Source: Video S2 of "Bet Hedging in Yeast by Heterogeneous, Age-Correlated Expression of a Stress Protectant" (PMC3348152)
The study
The authors film very many small colonies (microcolonies) of genetically identical budding yeast, Saccharomyces cerevisiae, by automated microscopy, and measure growth, protein expression and survival of stress for each one.

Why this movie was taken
It illustrates the growth assay and its image analysis. Cells in logarithmic growth were plated sparsely in liquid synthetic complete medium on Concanavalin A-coated glass-bottomed 96-well plates and kept at 30°C, without stress. Left: bright-field image (10× air objective), part of one field. Right: the same view with the output of the authors' software; each tracked microcolony is filled with a colour, and the printed numbers appear to be tracking labels. The colours are not fluorescence. The software measures area over time and stops tracking a colony that touches a neighbour or the field edge. The assay takes one image per hour; no clock or scale bar is visible in the frames seen. The strain is not stated for this movie (related panels use a control strain deleted for YFR054C, a dubious open reading frame).

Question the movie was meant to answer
How does the area of each microcolony change over time in the same field, and how do the microcolonies compare?

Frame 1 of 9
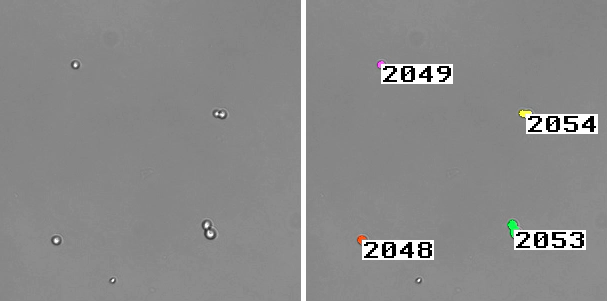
Each founder yeast cell sits alone on the glass, probably held by Concanavalin A binding the mannose-rich glycoproteins of its wall, so its descendants should stay together as a clone. Budding yeast grow by polarising secretion and wall synthesis into a bud. At the G1 exit called Start, cyclin-Cdk1 activity commits the cell to budding and DNA replication; after mitosis, septum formation and cytokinesis release a daughter that is usually smaller and must grow longer before it buds. In synthetic complete medium at 30°C this cycle typically takes about one and a half to two hours. With nutrients plentiful, colony area should therefore rise nearly exponentially, and the experiment asks whether genetically identical founders do so at the same rate.

The founders are now at different cell-cycle stages, as expected of an unsynchronised log-phase culture. Colonies 2048 and 2049 each begin as one rounded cell with no resolvable bud, whereas 2053 and 2054 are two-lobed, probably a mother with a large bud or a newly divided, still attached pair. Starting areas thus differ before any growth is measured, so the fair comparison is proportional increase. A much smaller untracked body near 2048 could be a small or dead cell, or debris; only later growth can tell.

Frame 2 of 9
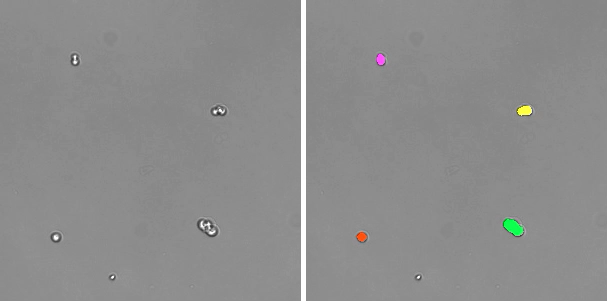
Three of the four founders are now adding cells or buds, so they are cycling after plating, while 2048 lags. Colony 2049 has passed Start: its single rounded cell now carries a second lobe, most simply a bud built by polarised secretion and wall synthesis. In 2053 the two-lobed founder has become a compact cluster with at least one extra lobe, probably because both mother and daughter are budding; 2054 has also thickened and gained a lobe. The new cells stay pressed against their parents, as expected if wall adhesion and Concanavalin A keep each clone together.

Colony 2048 remains one rounded cell with little change in size. It may be a small daughter still growing in G1, a cell recovering slowly from plating, or one whose bud is hidden along the viewing axis. One interval, probably an hour and less than a full cycle, cannot separate a late cell-cycle position from slow growth. The small untracked body has not grown, which favours debris or a non-dividing cell.

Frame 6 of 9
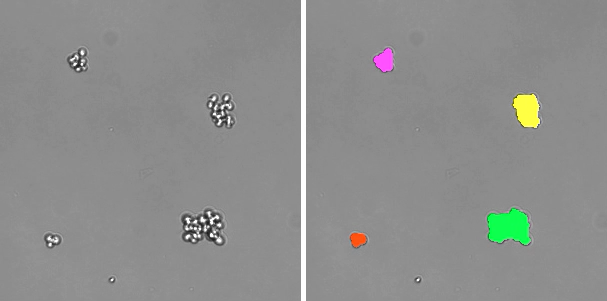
The three colonies that were already budding have now gone through repeated rounds of division. Each new daughter becomes a mother itself, so growth compounds. Over these four intervals, probably four hours, the outlines of 2053 and 2054 each expand roughly fivefold, a doubling time of about 1.7 hours. That matches ordinary log-phase cycling, and their similar proportional gain suggests that 2053 is larger mainly because it started larger. Colony 2049 gains roughly fourfold. Its area first stands still for an hour and then at least doubles as four separate lobes come into view, so its cells were probably stacked or overlapping rather than paused. Otherwise the clones spread mostly sideways, so area remains a fair proxy for biomass over several hours.

Colony 2048 has now passed Start more than once: the founder was viable, but its clone cycles slowly. A small bud appears on it in the first hour of this interval and enlarges into a daughter, the clone then stays two-lobed for about two hours, and only in the last hour does a third, smaller lobe appear. Its area therefore only about doubles. A late cell-cycle position would delay the first bud but not the long wait for the next one, so a slow cycle is likelier than an initial lag alone, as in some old or stressed mothers. The untracked body still has not grown, strengthening the case for debris or a non-dividing cell.

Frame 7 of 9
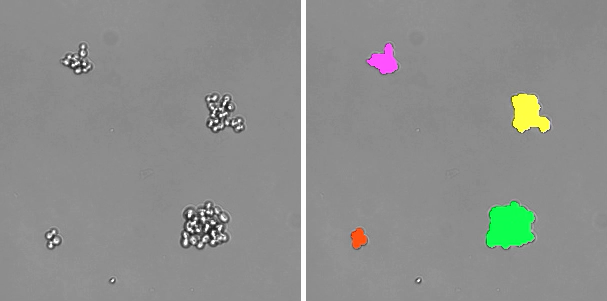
The clones keep growing by budding, and new cells now push older ones aside. In 2053, cells have filled the concavity on its lower flank, and its area rises about 1.5-fold, close to the earlier pace if the interval is one hour. Colony 2049 gains slightly more, nearly 1.6-fold, and a large cell at its edge now carries a daughter or bud, extending a short arm. Colony 2054 also gains about 1.45-fold: a group of about four lobes now projects from one corner, where only a closely packed pair was seen before, probably through budding plus displacement by expanding neighbours. The three proliferating clones therefore keep nearly the same proportional rate although their sizes differ about threefold, as expected if each cell's cycle, and not the size of the clone, sets the pace.

Colony 2048 now shows about four clear lobes and gains about 1.3-fold. One of the founder's descendants has put out a lobe of its own, so daughters in this clone can also pass Start. The gain is smaller than in the neighbours, but one interval in so few cells cannot show whether the clone is speeding up. The untracked body remains unchanged.

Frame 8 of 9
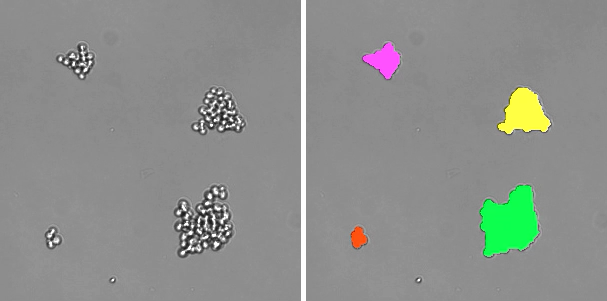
The three proliferating clones are still growing nearly exponentially, as successive generations of daughters bud and push the cells at the edge outward. Colony 2053 gains about 1.65-fold in area, at least its earlier pace, with no sign of crowding or nutrient limitation. A knot of cells now juts from its upper edge, and new cells extend from a lower corner. In 2054 (about 1.5-fold), cells fill the notch beside the earlier projecting group while about three lobes protrude from the opposite corner. Expanding cells are thus rearranging the clone as they add to it. Colony 2049 gains about 1.4-fold, with cells filling in around its arm and a pair extending on one flank; uneven timing and overlap among so few cells could explain the slightly smaller gain.

Colony 2048 keeps its four lobes and gains only a few percent in area, although the two smallest lobes look somewhat longer. With so few cells, one quiet hour can fall between buddings, so this does not show arrest. Together with the long earlier wait between buds it fits a slow cycle, whose cause, perhaps founder age or mitochondrial damage, cannot be seen here.

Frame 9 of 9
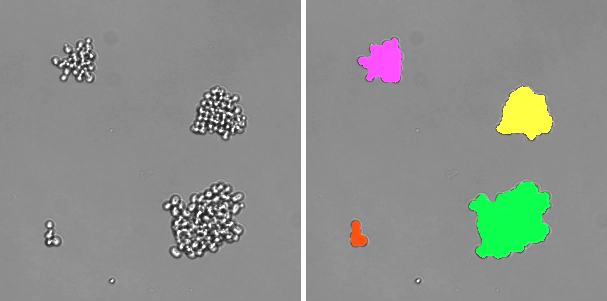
The three proliferating clones are still adding daughters, and the burst in 2049 supports uneven cell-cycle timing or overlap rather than a lasting slowdown. Its area rises roughly 1.7-fold as new cells surround its arm and extend from its lower edge. Colony 2053 gains about 1.45-fold, spreading outward on both flanks, with no clear sign of nutrient limitation. Colony 2054 gains only about 1.25- to 1.3-fold, its smallest step since budding resumed in earnest: the lobes that protruded are now joined to a fuller flank as cells fill gaps. Projected area may therefore understate its new biomass, especially if some cells sit above others.

Colony 2048 is proliferating again, slowly. The lobe that one daughter carried has become a separate, rounded cell lying farther out, most simply a granddaughter of the founder that has finished growing and been released. The daughter it probably left behind already shows another small lobe, making about five in all. Area rises about 1.15-fold. This argues against arrest: the previous quiet hour was a pause between visible buds. The daughter's first and second lobes appeared about two hours apart, so this descendant may be cycling faster than the founder did, although lineage is uncertain at this resolution. These neighbours share the same medium, so founder state is likelier than general starvation, but the cause remains unseen.

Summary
Each founder yeast cell builds a clone by budding: it passes Start, directs wall synthesis into a bud and divides, and each daughter later becomes a mother. Cells that stay together make the clone's area a proxy for growth. Times assume one hour per frame.

At 0 h, 2048 and 2049 were single cells, while 2053 and 2054 were two-lobed. By 1 h, all but 2048 had added lobes. By 5 h, 2053 and 2054 had expanded about fivefold and 2049 about fourfold since 1 h. Clone 2048 budded by 2 h, stayed two-lobed until 4 h and had three lobes at 5 h. From 5 to 8 h, the three proliferating clones kept adding cells and rearranging. From 1 to 8 h their outlines grew about 18-fold (2053), 16-fold (2049) and 16-fold (2054), average doubling times of about 1.7 h; drawing the edge differently gives up to about 2 h. Clone 2048 grew just under fourfold, doubling in about 3.6 h, paused from 6 to 7 h, then released a cell and budded again. No general slowdown appeared, so nutrients probably remained sufficient.

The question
The movie answers this clearly for this field. Three colonies expand approximately exponentially and at nearly equal proportional rates. Clone 2053 ends largest because it started largest: it was about three times the outline of 2049 at 1 h and still is at 8 h. Single hourly steps vary from almost no gain to more than a doubling, because few cells bud unevenly and overlap, so rates need several hours. Clone 2048 is the exception. Its first bud was late and its next was about three hours later, so its slow growth is not just an initial delay. Four colonies cannot show how common this is. In the same paper's Video S1, 33 of 34 colonies followed over the same seven intervals grew 9- to 18-fold by my measurement and one only about 2.4-fold, so a clone as slow as 2048 looks like a minority type. Gaps and stacked cells distort all these areas.

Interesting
1. Clone 2048 cycles at about half its neighbours' rate without stopping. The slowness is fairly certain; its cause is unknown. In other work, respiration-deficient petites grow slowly, slower cells tend to be replicatively older, and DNA damage may slow some cells (PMC6241136, PMC4557116); in isogenic yeast, altered mitochondrial membrane potential also predicts slow growth (PMC6366901). Bud-scar staining, a Rad52 focus reporter and a membrane-potential dye could separate these.

2. Slow growth in 2048 may belong mainly to the founder. One daughter seems to bud twice about two hours apart, while the founder's clone waited about three hours between its first two buds. The caption of Video S3 describes slow-growing cells producing fast-growing progeny, which makes this plausible, but with five lobes it is a guess. Lineage tracking at higher magnification for several more hours would test it.

3. Some edge cells in 2053 look larger and more elongated than those in 2049 and 2054, and its founder pair was also large. Inherited size, possibly diploidy, could explain this. Confidence is low because focus and stacking affect apparent size, and the 2048 founder is also large. DNA-content flow cytometry and volume measurements would test it.

4. Cells shift within clones: 2049's outline stands still for an hour before its cells spread apart, gaps close in 2054, and one cell moves outward in 2048. Cells may be only loosely held to one another and the glass. Growth forces, weak adhesion and fluid motion remain alternatives. Frequent imaging on different Concanavalin A densities could distinguish them.

